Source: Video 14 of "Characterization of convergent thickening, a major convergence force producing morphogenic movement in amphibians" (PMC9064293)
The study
The authors use explants and whole embryos of the frog Xenopus laevis to study how the involuting marginal zone (IMZ), the ring of tissue around the vegetal endoderm, produces force during gastrulation. They measure tissue surface tension and related mechanical properties.

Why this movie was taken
It is an example of the recordings used to estimate surface tension from the outline of a cell aggregate resting under gravity (axisymmetric drop shape analysis). Two aggregates of deep cells, without the superficial epithelium, are seen side-on, an imaging setup that used a 45° mirror. Left: deep ventral IMZ (presumptive mesoderm). Right: deep animal cap (presumptive ectoderm). Greyscale imaging; no fluorescent marker or treatment is mentioned for this movie. Filming starts just after release from a cover glass, about 1 h after the onset of gastrulation, and lasts about 2 h at 3 min per frame. The file has 79 frames but only about 40 distinct ones, so many are repeats. Scale bar (white, unlabelled) 500 µm.

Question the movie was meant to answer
How does the side profile of each aggregate behave over time once the cover glass is removed, and do the two tissues differ?

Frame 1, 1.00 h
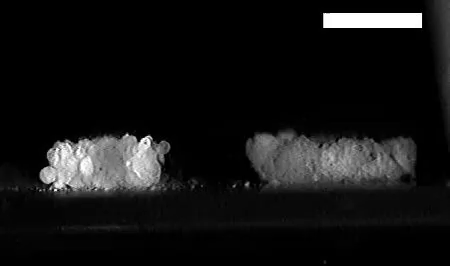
Both aggregates are living tissues made only of deep cells, with the superficial epithelium removed, so the cells' own cortex and adhesions must set their shape. In such tissues, actomyosin puts the cortex under tension, while cadherin-based adhesion lowers tension where cells touch. Cells at the free surface therefore carry an excess tension, and as they exchange neighbours the tissue can slowly flow like a viscous liquid, reducing its exposed area. Gravity opposes this by flattening the mass. The balance shows in the side profile, from which surface tension can be estimated once the shape settles, given size and density difference.

Here both tissues are far from that balance. The ventral mesoderm (left) and the ectoderm (right) are still slabs with nearly level tops, roughly 250–280 µm high but about 600 and 850 µm wide, presumably the shape imposed by the cover glass. Their edges are steep and lumpy. The mesoderm looks the less cohesive, with rounded cells or small clumps bulging from its flanks, perhaps loosened by dissection; the ectoderm has a more continuous, though still bumpy, outline. Because the pieces differ in size, width alone cannot rank their tensions; what matters is how each rounds from here.

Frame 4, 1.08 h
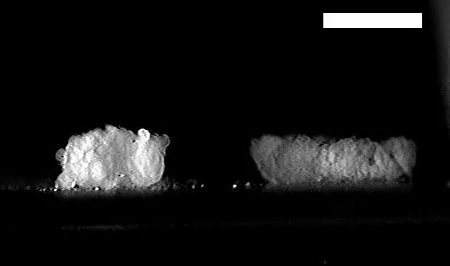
The ventral mesoderm is already pulling itself together. Within about 5 minutes it narrows from roughly 660 to 575 µm across, counting the bulging cells, and its middle rises about 50 µm, so the flat top becomes a low dome. Most of the narrowing is on the flank away from the ectoderm. There, a rounded cell or clump that stuck out near the base is drawn flush with the mass, and the grooves between neighbouring lumps grow shallower. Adhesive contacts are probably widening as cortical tension shrinks the free surface. Change this fast may also include elastic recoil from the cover glass, not just cells exchanging neighbours.

This weakens my earlier impression of poor cohesion: much of the mesoderm's lumpiness was probably temporary, though a few rounded cells still protrude.

The ectoderm barely changes; only its edge facing the mesoderm draws in slightly. It could have lower tension or higher viscosity, but a larger piece also rounds more slowly, so its tension cannot be judged yet.

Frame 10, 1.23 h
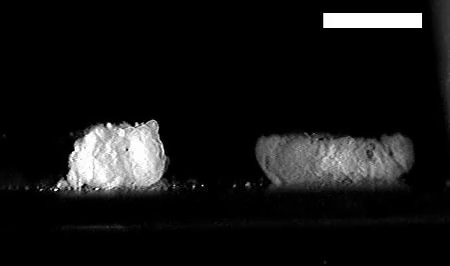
Both tissues are now rounding, and the ectoderm has clearly joined in. It narrows from about 840 to 800 µm, its steep sides turn into smooth convex curves, and its far lower corner lifts from the floor, though its top stays flat. Surface tension generates the most pressure where a surface curves most sharply, so a slab should round from its rim inward. The ectoderm is therefore contracting its free surface too, only more slowly for its size.

The mesoderm narrows from about 575 to 505 µm, leaving aside a few loose cells at its base. This is slower than before, as expected if elastic recoil is fading and viscous flow is taking over. The protruding flank cell is drawn flush, and a rounded cell on top shifts inward and sinks, presumably as neighbours spread adhesive contacts over it. Smoothing is uneven: the upper lobe facing the ectoderm swings upright into a peak, so the outline is not yet the symmetric drop a tension estimate needs.

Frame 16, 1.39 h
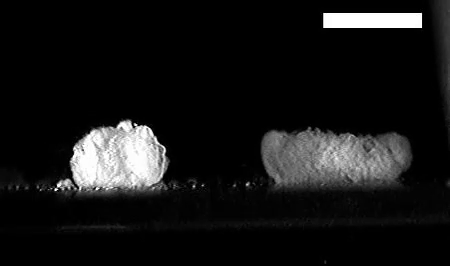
The mesoderm is now rounding mostly from its base. Its widest part barely changes (about 505 to 490 µm), but on the flank away from the ectoderm the foot retreats by roughly 50 µm, so the side curves under and the floor contact shrinks. This fits surface tension peeling a weakly adhering tissue off its support. The loose cells there stay behind as the foot withdraws, so they were probably poorly attached. The upper peak facing the ectoderm sinks into a rounded shoulder, showing it was temporary. A clump of cells still protrudes from the top, though, so my earlier picture of rounded cells being absorbed there holds only in part.

The ectoderm narrows from about 800 to 765 µm. Its edge facing the mesoderm swells into a smooth rim, and both that rim and the bumpy middle rise by roughly 25–35 µm, whereas the far lobe hardly rises. The dip that remains lies where an oblique cleft has set off this far lobe since release. The cleft is growing fainter, probably as adhesive contacts seal it. Tissue displaced from the contracting edge is probably being carried inward and upward by viscous flow. Neither outline is at equilibrium yet.

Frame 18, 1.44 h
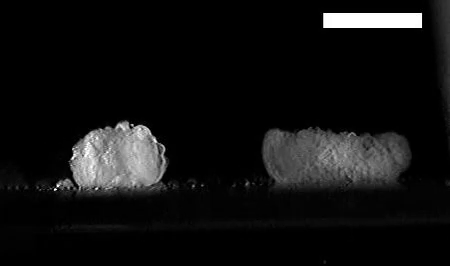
Neither tissue changes shape measurably over these 3 minutes. The mesoderm stays about 490 µm wide, and the ectoderm draws in by perhaps 5 µm on the side facing the mesoderm, which is close to the measurement error. This suits slow, viscous rounding, in which cells must rearrange their contacts before the outline can move, and the fast early recoil is clearly over. One short interval cannot show that either tissue has reached equilibrium, and the ectoderm's uneven top and the fading cleft beside its far lobe argue that it has not.

Both tissues look dimmer, probably from illumination or exposure, but the reduced glare reveals more of the mesoderm's surface. It consists of broad lobes separated by upright grooves, with the clump still protruding on top and a thin, scalloped edge on the flank facing the ectoderm. Its cells have therefore pulled the mass into a compact mound without yet merging these lobes into one smooth surface. The grooves could be folds left by dissection and compression, which surface tension should gradually smooth out.

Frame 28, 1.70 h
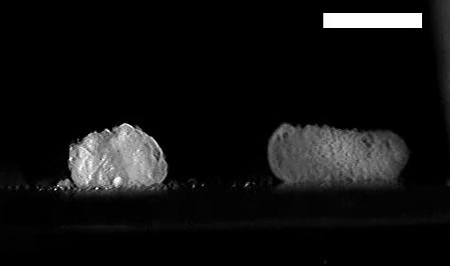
The mesoderm is now remodelling its outline without becoming narrower. It stays about 490–500 µm wide, but tissue in the lobe facing the ectoderm shifts over the top: its crest moves roughly 80 µm away from the ectoderm over about 15 minutes, together with a bright rounded cell or clump that later fades from view. The crest reaches and largely replaces the protruding top clump. Meanwhile the lobe's lower flank bulges about 20 µm toward the ectoderm. This shared movement suggests that the lobe is flowing or slumping from its shoulder, or turning slightly, with cell contacts zipping together behind it. The scalloped flank becomes a smoother slope, supporting my idea that surface tension irons out such folds, although grooves persist elsewhere. The result is still a lopsided peak, so stable width does not mean equilibrium.

The ectoderm keeps contracting, from about 760 to 715 µm, mainly on the side facing the mesoderm, whose foot also withdraws. That rim rises about 25–30 µm, and bumps along the top converge from both ends toward the middle, showing that surface tissue really flows inward. The dip beside the far lobe largely fills, leaving a top that slopes toward the far rim. This slow, continuing change suits viscous rounding of a larger piece, so tensions still cannot be ranked.

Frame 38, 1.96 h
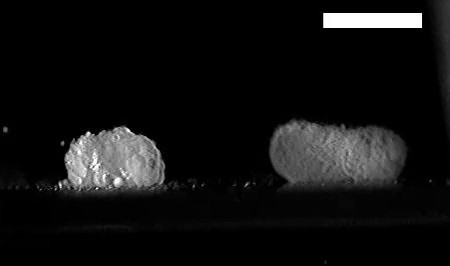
The mesoderm keeps an upper width of about 500–515 µm, but its surface is still moving. On the lobe facing the ectoderm, the old peak shifts away and sinks while a small bump follows it over the top. At the same time, a dark cleft on the flank facing the ectoderm descends roughly 50 µm, and a bright patch on the lobe's near face also slides down, though part of that could be shifting glare. A lobe rolling away from the ectoderm should lift this flank, so slumping, with tissue spreading outward and down from the shoulder, is more likely; some turning toward the viewer would also fit. The movement is too broad for local contact zipping alone. The crest drops about 15–20 µm and the top broadens. The opposite foot has begun to creep back toward the loose cells it left behind. A few loose cells or fragments leave that flank, so not every protruding cell is incorporated.

The ectoderm narrows from about 710 to 695 µm, both rims rise roughly 20–25 µm, and its foot facing the mesoderm draws inward while the far foot stays fixed. The crest of the near rim moves about 45 µm inward, so contracting flank tissue is probably being carried up onto the top. A shallow dip remains before the far rim. Neither tissue has reached a settled drop shape.

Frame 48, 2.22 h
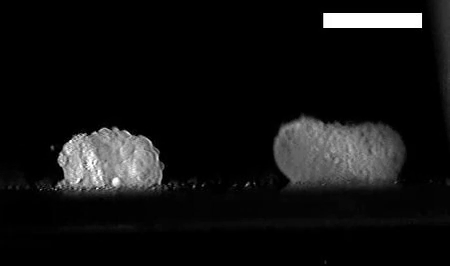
The mesoderm is now shifting sideways more than rounding. Over about 16 minutes its upper flank moves 30–40 µm away from the ectoderm, cells along the crest travel about 55 µm the same way, and a bright cell or clump on that shoulder goes with them before disappearing from the outline. The foot below advances only about 20 µm, over the loose cells it had left behind, and the opposite side follows by about 10 µm, so the mass widens by 25–30 µm, counting a newly bulging flank cell, without growing taller. A bright cell at the base stays put. My focus on one lobe was too local: much of the mound is leaning or slumping, its top moving faster than its base, and the groove persists. This could be passive settling under gravity; active cell migration is another possibility, since isolated Xenopus mesoderm cells are much more motile than ectoderm cells (PMC7815211).

The mesoderm's surface also becomes more scalloped, with individual cells bulging from the crest and the ectoderm-facing side. Its surface cells may be rounding their free faces under cortical tension, or adhering less tightly; sharper focus could contribute.

The ectoderm keeps contracting smoothly, from about 695 to 670 µm, while both rims rise roughly 15–20 µm and the shallow dip remains. Surface tension is probably still driving slow inward flow, so neither profile has settled.

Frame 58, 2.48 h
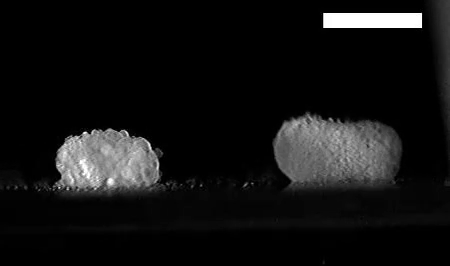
The mesoderm's outline has almost stopped leaning and spreading, but its surface cells keep streaming. The main outline stays about 530 µm wide and just under 300 µm high, while cells along the crest travel roughly another 50 µm away from the ectoderm, slowing from about 5 to 2 µm per minute. A last sideways step of about 10 µm is shared by both tissues and the floor debris, so it comes from the view. Cell exchange over a steady outline means that a stable shape is not a static tissue. The bright strip along the groove shrinks to a patch low on the mound, which may mean the groove is closing, though shifting light could do the same. Individual cells still bulge from the crest, and one rounded cell comes to protrude from the flank facing the ectoderm. It is probably weakly attached, so the surface remains loosely packed.

The ectoderm narrows steadily from about 670 to 650 µm, slightly less than in the previous interval. Its floor contact shrinks only slightly, but its top rises 10–20 µm, including the middle, consistent with tension-driven flow still lifting displaced tissue. The crest of its near rim keeps moving inward. Its lopsided top, with a shallow dip before the far rim, shows it has not settled.

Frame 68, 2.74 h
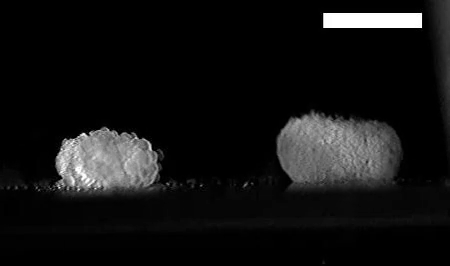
The mesoderm holds its overall shape while its surface cells keep shifting. It stays about 530 µm wide and 300 µm high, yet the crest drifts roughly 30 µm away from the ectoderm as the base and flanks stay put. With the outline steady, this looks like local movement of upper cells, not more whole-mound leaning. The bright cell at the base fades within about 10 minutes without travelling; neighbours may have covered it, though changing light could also hide it. My suggestion that the groove was closing now looks doubtful: the bright strip lengthens again, and a sharper seam sets off the lobe facing the ectoderm, whose cells still bulge. Adhesion there is probably too weak to flatten their free faces; in other assays, Xenopus mesoderm cells also adhered less strongly than ectoderm cells (PMC5537356).

The ectoderm still contracts, from about 650 to 635 µm, mainly on its mesoderm-facing flank, while its floor contact barely changes. The crest of that rim no longer rises but shifts farther inward, and the middle rises about 15 µm, so the shallow dip gives way to a lopsided slope. Inward flow is therefore filling in the top. The tissue remains smooth along its flanks but unsettled.

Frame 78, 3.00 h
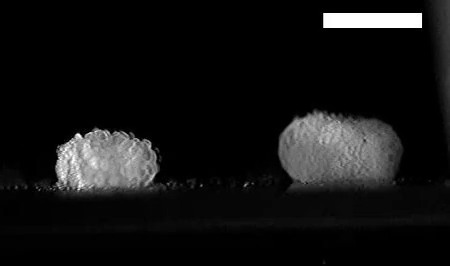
Both tissues have nearly stopped rounding, though neither is a symmetric drop. The mesoderm stays about 525 µm wide and 300 µm high while its surface cells keep moving: cells at the crest drift roughly 30–40 µm away from the ectoderm. The seam around the ectoderm-facing lobe blurs, so my view of it as a persistent boundary weakens; neighbouring cells are probably joining across it. An upright groove remains on the opposite flank, and cells still bulge along the outline, consistent with weak adhesion between them.

The ectoderm stays near 630 µm wide, its first interval without clear narrowing. Its crest and far rim both rise about 10 µm, so the slope persists. Resistance from gravity may now nearly match the tension, although slight inward flow continues on top.

Both are about 1.7 times wider than high, but that does not rank their tensions. A liquid drop this flat should be widest roughly a third of the way up. The mesoderm comes close to this, whereas the ectoderm is widest near mid-height, above an undercut foot, so it does not yet have the shape of a drop balanced by gravity. Its overall height would suggest higher tension than in the smaller mesoderm; its flatter upper part would suggest the reverse.

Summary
In an aggregate of deep cells, cortical tension and cell adhesion reduce the free surface, while gravity flattens the mass and slow cell rearrangement makes the tissue behave like a viscous liquid. Release from the cover glass left both tissues as slabs (1.00 h).

The mesoderm rounded fast, from about 660 to 490 µm wide by 1.39 h, probably by elastic recoil followed by viscous flow. It then stopped narrowing. Cells kept streaming over its top, away from the ectoderm (1.44–3.00 h), while its ectoderm-facing flank moved down (1.70–2.22 h). It widened to about 525 µm, its top fell from about 320 µm at 1.70 h to 295 µm at 2.48 h, and its outline became scalloped with bulging cells.

The ectoderm rounded slowly and smoothly. Surface tissue converged from both ends toward the middle, filling a dip beside a cleft present since release. Its width fell from about 850 µm to 650 µm at 2.48 h and about 630 µm at 3.00 h, as its height rose from about 270 to 370 µm. Its floor contact shrank, almost entirely on the side facing the mesoderm.

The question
The movie answers this partly. Both tissues round up, but differently: the mesoderm finishes narrowing by about 1.4 h and later flattens partway (1.39, 1.70 and 2.48 h), whereas the ectoderm narrows and thickens until near the end (1.00 to 3.00 h). The final mesoderm is scalloped and the ectoderm smoother along its flanks.

The movie does not rank their surface tensions. The ectoderm is still undercut and widest near mid-height, unlike a settled drop, so its total height and its flat top point to opposite rankings. Tissue densities are not given, only one view is shown, and there is one aggregate of each. Faster rounding of the mesoderm could reflect its smaller size or lower viscosity: in other Xenopus explants, mesoderm was clearly less viscous than ectoderm but only slightly lower in surface tension (PMC7815211).

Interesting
1. The mesoderm partly flattens after rounding, as cells bulge from its surface (1.70–2.48 h). Its surface tension or adhesion may fall with time, though slumping, turning or altered focus could contribute. Confidence is low to moderate. Replicates filmed from two sides, with cadherin and myosin imaging, would test this.

2. Mesoderm surface cells travel together over the top, away from the ectoderm (1.44–3.00 h), even after the outline steadies near 2.3 h. In the ectoderm, surface tissue instead converges from both ends. Simple rolling is unlikely, because the ectoderm-facing flank descends; slumping, turning toward the viewer or active migration remain possible. The movement is fairly certain, its cause is not. Tracking labelled nuclei, with and without a neighbouring aggregate or with protrusions inhibited, would separate these.

3. The ectoderm's near foot withdraws by roughly 170 µm over the movie while its far foot hardly moves, whereas the mesoderm's far foot retreats until 1.39 h and then creeps back out by about 70 µm. Attachment to the floor may be uneven, and the mesoderm may spread on it or have less tension to peel it off. Confidence is low. Comparing non-adhesive with fibronectin-coated floors, using size-matched aggregates, would test this.

